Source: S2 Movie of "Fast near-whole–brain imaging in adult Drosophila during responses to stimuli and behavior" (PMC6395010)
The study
The authors use light field microscopy to record calcium or voltage signals from nearly the whole brain of head-fixed adult flies, which can still move their legs on a ball, while stimuli are given or the fly behaves spontaneously.

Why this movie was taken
It shows brain activity and behaviour together while UV light is flashed. Left panel: maximum projection through the reconstructed brain volume of a fly with the calcium sensor GCaMP6f in neurons throughout the brain (brighter when calcium rises). Slow background and bleaching were subtracted, so brightness shows changes, not anatomy alone. The viewing axis is 19 degrees from the anterior-posterior axis. Right panel: the same fly filmed from the front under infrared light, with its legs on a ball. A small square at the top left of the right panel (grey in the frame seen) marks UV flashes. In the last frame the left panel is black; the reason is not stated. No clock or scale bar is visible; many frames are repeats.

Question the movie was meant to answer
Does brain calcium change in relation to the light flashes, and if so where and when, and what does the fly do meanwhile?

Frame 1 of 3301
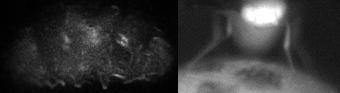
The system is an awake adult fly's brain, with the optic lobes at the two sides and the central brain between them, still connected to a body whose legs can push a ball. When neurons depolarise, voltage-gated channels admit calcium, which GCaMP6f reports with a lag and a decay of a few hundred milliseconds, so the signal follows pooled activity in neuropil rather than single spikes. From other work, UV excites R7 photoreceptors, and R1-6 too. These signal through the lamina and medulla to the lobula complex, which feeds the central brain. The flashes therefore test how far a visual signal spreads, and whether it can be told apart from the broad activity that accompanies walking and grooming.

At this moment no flash marker is visible, and the brain appears to be in a low, uneven baseline state. Both optic lobes are dim, as expected without strong visual drive, while a few central patches are brighter and differ between the two sides, probably ongoing spontaneous activity. The sharp, curved rims along the brain's lower edge may instead be slight tissue movement left after background subtraction. The legs reach down to the ball, but one frame cannot show whether the fly is walking or standing still.

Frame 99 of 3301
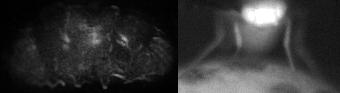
The fly makes a short stepping movement, then slows to small leg adjustments. The foreleg on one side, initially drawn up, comes down beside the head and stays there, while a leg behind it on the same side shifts and resettles. The ball's dark patches travel up toward the fly, quickly at first and then hardly at all. Seen from in front, this means the legs push the top of the ball backward, as in forward walking.

Meanwhile, diffuse GCaMP6f signal across the central brain falls steadily, well beyond its frame-to-frame noise, and a spot near the lower midline fades with it, leaving an upper midline patch to stand out. In other work, walking raises calcium broadly through the fly brain, even without useful vision [PMC10168698], so this is probably activity subsiding as stepping stops. The optic lobes fade only slightly and no flash marker appears, so there is no evidence of visual drive. The two lateral bright patches barely change. In the study's odour movie, taken at the same viewing angle, patches at similar sites respond to ethanol, so these are probably mushroom-body neuropil with a standing signal.

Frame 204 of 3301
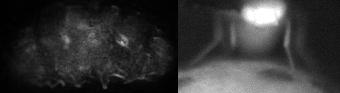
The fly goes from near-standing back to walking. At first it only lifts and resets one foreleg while the ball hardly turns. The two forelegs then swing at different moments, first one and then the other, and the ball's dark patch travels up toward the body as the dark notch on its rim disappears. This fits resumed forward walking, driven by leg motor circuits in the ventral nerve cord, which lies outside the imaged volume.

In the brain, diffuse central GCaMP6f signal keeps falling while the fly stands. The midline patch in the upper central brain stays bright longer, then fades too, near frame 160. As stepping returns, all of these signals turn upward together: diffuse signal regains roughly a third, and the midline patch, the lower-midline spot and one lateral patch recover partly. A slow signal tied to the walking state explains this better than one locked to each step, with the midline lagging the rest. The lateral patch therefore carries some changing signal as well as a steady baseline. No flash marker appears and the optic lobes remain dim, so the movement looks spontaneous.

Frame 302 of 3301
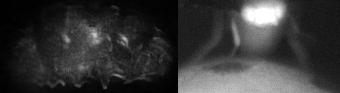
The fly keeps walking, and activity builds at two sites in its central brain during the bout. The forelegs repeatedly alternate between reaching to the ball and swinging out of position, and successive dark patches on the ball travel up toward the body, more slowly at the end. The patches also drift sideways, so the legs probably add turning or sidestepping to the forward drive.

A spot near the lower midline brightens early in the bout, with no flash marker on, so it can be driven without UV light. In other work, posterior slope regions around the oesophagus rise before the fly starts walking [PMC10168698], though I cannot place this spot so exactly. GCaMP6f signal in the upper midline patch climbs later, well after stepping is under way, and stays high. This delay argues against a signal locked to each step and favours a slower state signal, steering-related activity or spontaneous fluctuation. Diffuse central signal also climbs with walking and eases as the ball slows, as expected of a broad walking response. The optic lobes remain dim, so a UV response is unlikely.

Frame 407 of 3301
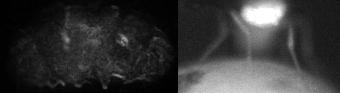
The fly slows to a near-stop, activity across its central brain subsides, and then a new leg movement begins. The ball's dark patch passes up and out of view, after which the forelegs hold almost the same posture while the ball hardly turns. Later one foreleg resets inward toward the midline, and another patch appears on the ball's flank, so the legs are driving it again.

The midline neuropil stays bright as stepping slows, dims during the pause, and remains low when movement resumes. Slow GCaMP6f decay may explain part of this persistence, and the sequence again looks like a slow walking-state signal rather than a step-locked one. Diffuse central signal and the lower-midline spot also decline with the slowing and recover only slightly by the end, which strengthens the case that both carry a walking-related component without light. The lateral patches persist. With the optic lobes still dim and no flash marker visible, these changes are probably internally generated.

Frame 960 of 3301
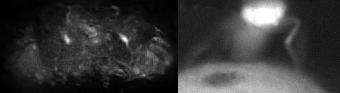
The first UV response appears within moments of light onset, in the optic lobes and in much of the central brain. Earlier in this stretch the lobes had dimmed further in the dark, and a vigorous spontaneous walking bout, roughly frames 545-650, raised diffuse central signal only slightly. Walking alone is therefore a poor explanation for what follows. The light comes on near frame 748. While the ball is still, GCaMP6f rises within about a dozen frames in both lobes, in paired spots flanking the lower midline and in the already active midline neuropil, so a fast visual pathway reaches the central brain before stepping. The legs then step, and diffuse central signal and a thin process above one spot brighten further; movement or arousal may add here.

Lobe and central signals fall by roughly half or more while the light stays on, which suggests adaptation, though stepping also slows. When the light goes off near frame 940, both lobes brighten again over the next 20 frames while the fly is nearly still. This is an OFF response; in other work, separate ON and OFF pathways carry light increments and decrements [PMC8967382]. The shifted lower rims and sharpened lobe edges indicate brain movement, so fine detail there is unreliable.

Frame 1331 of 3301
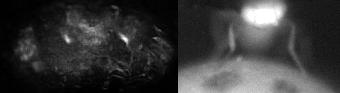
A second UV flash evokes a smaller visual response and then slower activity in the upper central brain. Beforehand, GCaMP6f signal falls throughout the brain, including the midline neuropil, while the fly shifts its legs and turns the ball only slowly. The light comes on near frame 1138. Within about a dozen frames both optic lobes brighten and spots reappear flanking the lower midline, and the upper midline neuropil rises from a very low level, all before the legs step about 30 frames after onset. The lobe response is roughly half that of the first flash or less, so the visual circuits may be less dark-adapted or have begun to habituate.

The lobes then adapt, losing most of their rise while the light stays on. The fly steps and turns the ball, diffuse central signal reaches a plateau, and the midline neuropil climbs slowly through most of the flash. This slow component fits walking or arousal added to vision. Late in the flash one lobe regains a granular bright patch without any change in the light; local activity is possible, but the shifted rims indicate brain movement, so its cause is uncertain. The marker goes off only at the very end, too late to show what outlasts the light.

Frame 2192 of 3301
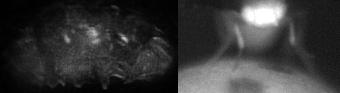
The brain responds to two UV flashes here, one with walking from the start and one with standing first. In the dark before them the lobes give a brief OFF response, and the fly then steps while diffuse central signal stays low. At the flash near frame 1534 the ball starts turning almost at once. Both optic lobes, the lower-midline spots, the diffuse central signal and the midline neuropil all rise, and the central signals stay high through the flash. When the light goes off, the lobe on one side brightens again, and diffuse signal and spots fade by a third or more although the fly walks on for about 100 frames. Light and walking together therefore drive more central activity than walking alone.

The fly then stands; diffuse signal falls first and the midline later. At the flash near frame 1936 the legs stay almost still for about 50 frames and the ball for longer, yet lobes and spots brighten at once. The midline neuropil brightens briefly with a ring-like outline, then dims. It may be the ellipsoid body, whose ring neurons include visual cells [PMC5654266]. Once stepping begins, the diffuse signal and midline recover and the spots rise to a second, higher level. The spots thus carry both visual and walking-related activity. Another OFF response follows light offset.

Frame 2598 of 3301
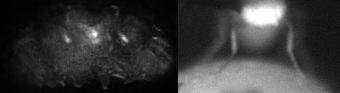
The brain goes through the standing, flash and walking sequence again. As the ball nearly stops, diffuse GCaMP6f signal falls first and the midline neuropil fades later. The light comes on near frame 2338. Both optic lobes, the lower-midline spots and a thin process beneath one lateral patch brighten within about 20 frames, and diffuse central signal begins a smaller rise, before the legs step about 30 frames after onset and the ball turns later still. The first part of this rise is therefore probably visual, while the midline neuropil hardly changes at first.

The fly then walks on through the flash. Diffuse signal and spots climb further, the lobes partly adapt, and the midline recovers gradually to its brightest level just after the flash, fitting a slower walking or arousal state. At light offset one lobe brightens again, another OFF response. The spots fade over the next 60 frames, but the ball also comes to rest in that time, so their loss cannot be credited to the light alone.

One lateral patch broadens in the dark and becomes compact during the light, in step with the brain's lower rims. The rims begin to fade at light onset, before stepping, so a slow brain shift that follows the light cycle is likelier than posture or local activity.

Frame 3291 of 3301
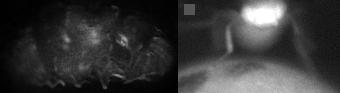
The brain answers two more UV flashes, and their timing separates vision from walking less neatly than before. While the fly stands in the dark after frame 2630, one optic lobe brightens slowly, so not all lobe signal is light-driven; only the abrupt changes at light onset and offset are. At the first flash, near frame 2740, lobes and lower-midline spots rise as stepping starts, and diffuse central signal and midline stay high while the fly walks fast. After the light goes off, one lobe gives an OFF response. Spots and diffuse signal fade over about 60 frames as the ball slows to a stop, and the midline fades later.

With the next flash, near frame 3142, the ball stays still for about 75 frames and the legs barely move. In that time the lobes, spots and diffuse central signal rise, and the midline neuropil, after a short further dip, climbs clearly by about 40 frames. Visual input or light-evoked arousal therefore recruits central circuits before walking. The forelegs then step and the ball turns faster and faster, yet central signals rise only briefly and then weaken with the light still on. Walking alone therefore does not set central activity, and adaptation becomes plausible. The split lateral patch follows the rims, so it is probably brain movement.

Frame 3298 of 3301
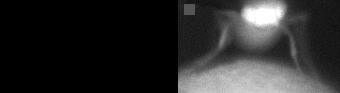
The fly keeps walking while the flash marker stays on, but its brain activity can no longer be followed. The foreleg that was bent beside the head reaches outward onto the ball's flank, the opposite foreleg comes inward toward the midline, and the ball's dark patches move out of view. The motor circuits in the ventral nerve cord are therefore still driving steps during the light.

The blank brain view is not neural silence. GCaMP6f decays over hundreds of milliseconds, and the tissue rims and persistent lateral patches vanished at the same moment, so the displayed brain recording has probably ended.

This leaves the last question open: without signal after the flash, I cannot tell whether the central decline was adaptation or a brief dip before walking-related recovery. Across flashes, the abrupt optic-lobe changes at light onset and offset are best explained by vision. The lower-midline spots respond quickly to light but also follow walking, and the broader central activity probably mixes vision, arousal and walking.

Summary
The fly's eyes feed light-driven activity through the optic lobes into a central brain whose own activity also varies with walking and arousal. GCaMP6f reports the pooled calcium, with a lag. There is no clock, so times are frame numbers.

For the first 745 frames no light was shown. The fly walked and paused. Up to about frame 410, diffuse central signal and a lower-midline spot followed walking, and an upper midline neuropil followed more loosely and later. A fast bout near 545-650 raised central signal little. Seven long UV flashes then came on near frames 748, 1138, 1534, 1936, 2338, 2740 and 3142, each lasting roughly 195 frames except the last, which outlived the recording. At each onset the optic lobes and paired lower-midline spots brightened within about 20 frames. The lobe response then wholly or partly adapted during the light and was by far largest at the first flash. At each of the six visible offsets at least one lobe brightened again, an OFF response. Diffuse and midline signals usually grew more slowly, as the fly began to walk. Near frame 3295 the brain display went blank while the fly kept walking.

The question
Answered for the optic lobes, partly for the central brain. Calcium changes at light onset and offset. The lobes and lower-midline spots rise before the ball turns in several flashes, most clearly at 1138, 1936, 2338 and 3142, so vision explains this early phase. The spots are not purely visual: they also follow walking in the dark, rise to a second level when walking starts, and fade after offset together with the diffuse signal. The fly usually stood or moved little before a flash. It stepped almost at once at 1534, and elsewhere the ball began to turn some 12 to 80 frames after onset. At similar ball speeds, central signal was higher with light than without, so light and walking or arousal combine. Slow brain movement, which follows the light cycle, blurs fine detail.

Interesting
1. Optic lobes answer both onset and offset, and the onset response shrinks over seven flashes. This could be habituation, loss of dark adaptation after the long first dark period, or residual bleaching effects. Sure of both patterns, unsure of the cause of the decline. Test: randomised dark intervals in many flies, with blind flies as controls.

2. Midline neuropil outlasts diffuse activity by roughly 25 to 35 frames after the last four visible offsets (1738, 2140, 2542, 2944), but not after the first two. It showed a ring-like outline near frame 1957, so it may be the ellipsoid body, and it may hold a persistent arousal or motor state. Moderately sure of the delay, unsure of the identity. Test: registration to an atlas, voltage imaging and silencing of candidate neurons during stops.

3. The midline's bright zone shifts toward the lower part of the patch in the dark and back up during the light. The shift tracks the brain's lower rims, as does the splitting of one lateral patch, so slow brain movement is the likeliest cause and sequential recruitment is not established. Moderately sure. Test: motion-corrected volumes with a calcium-insensitive marker.

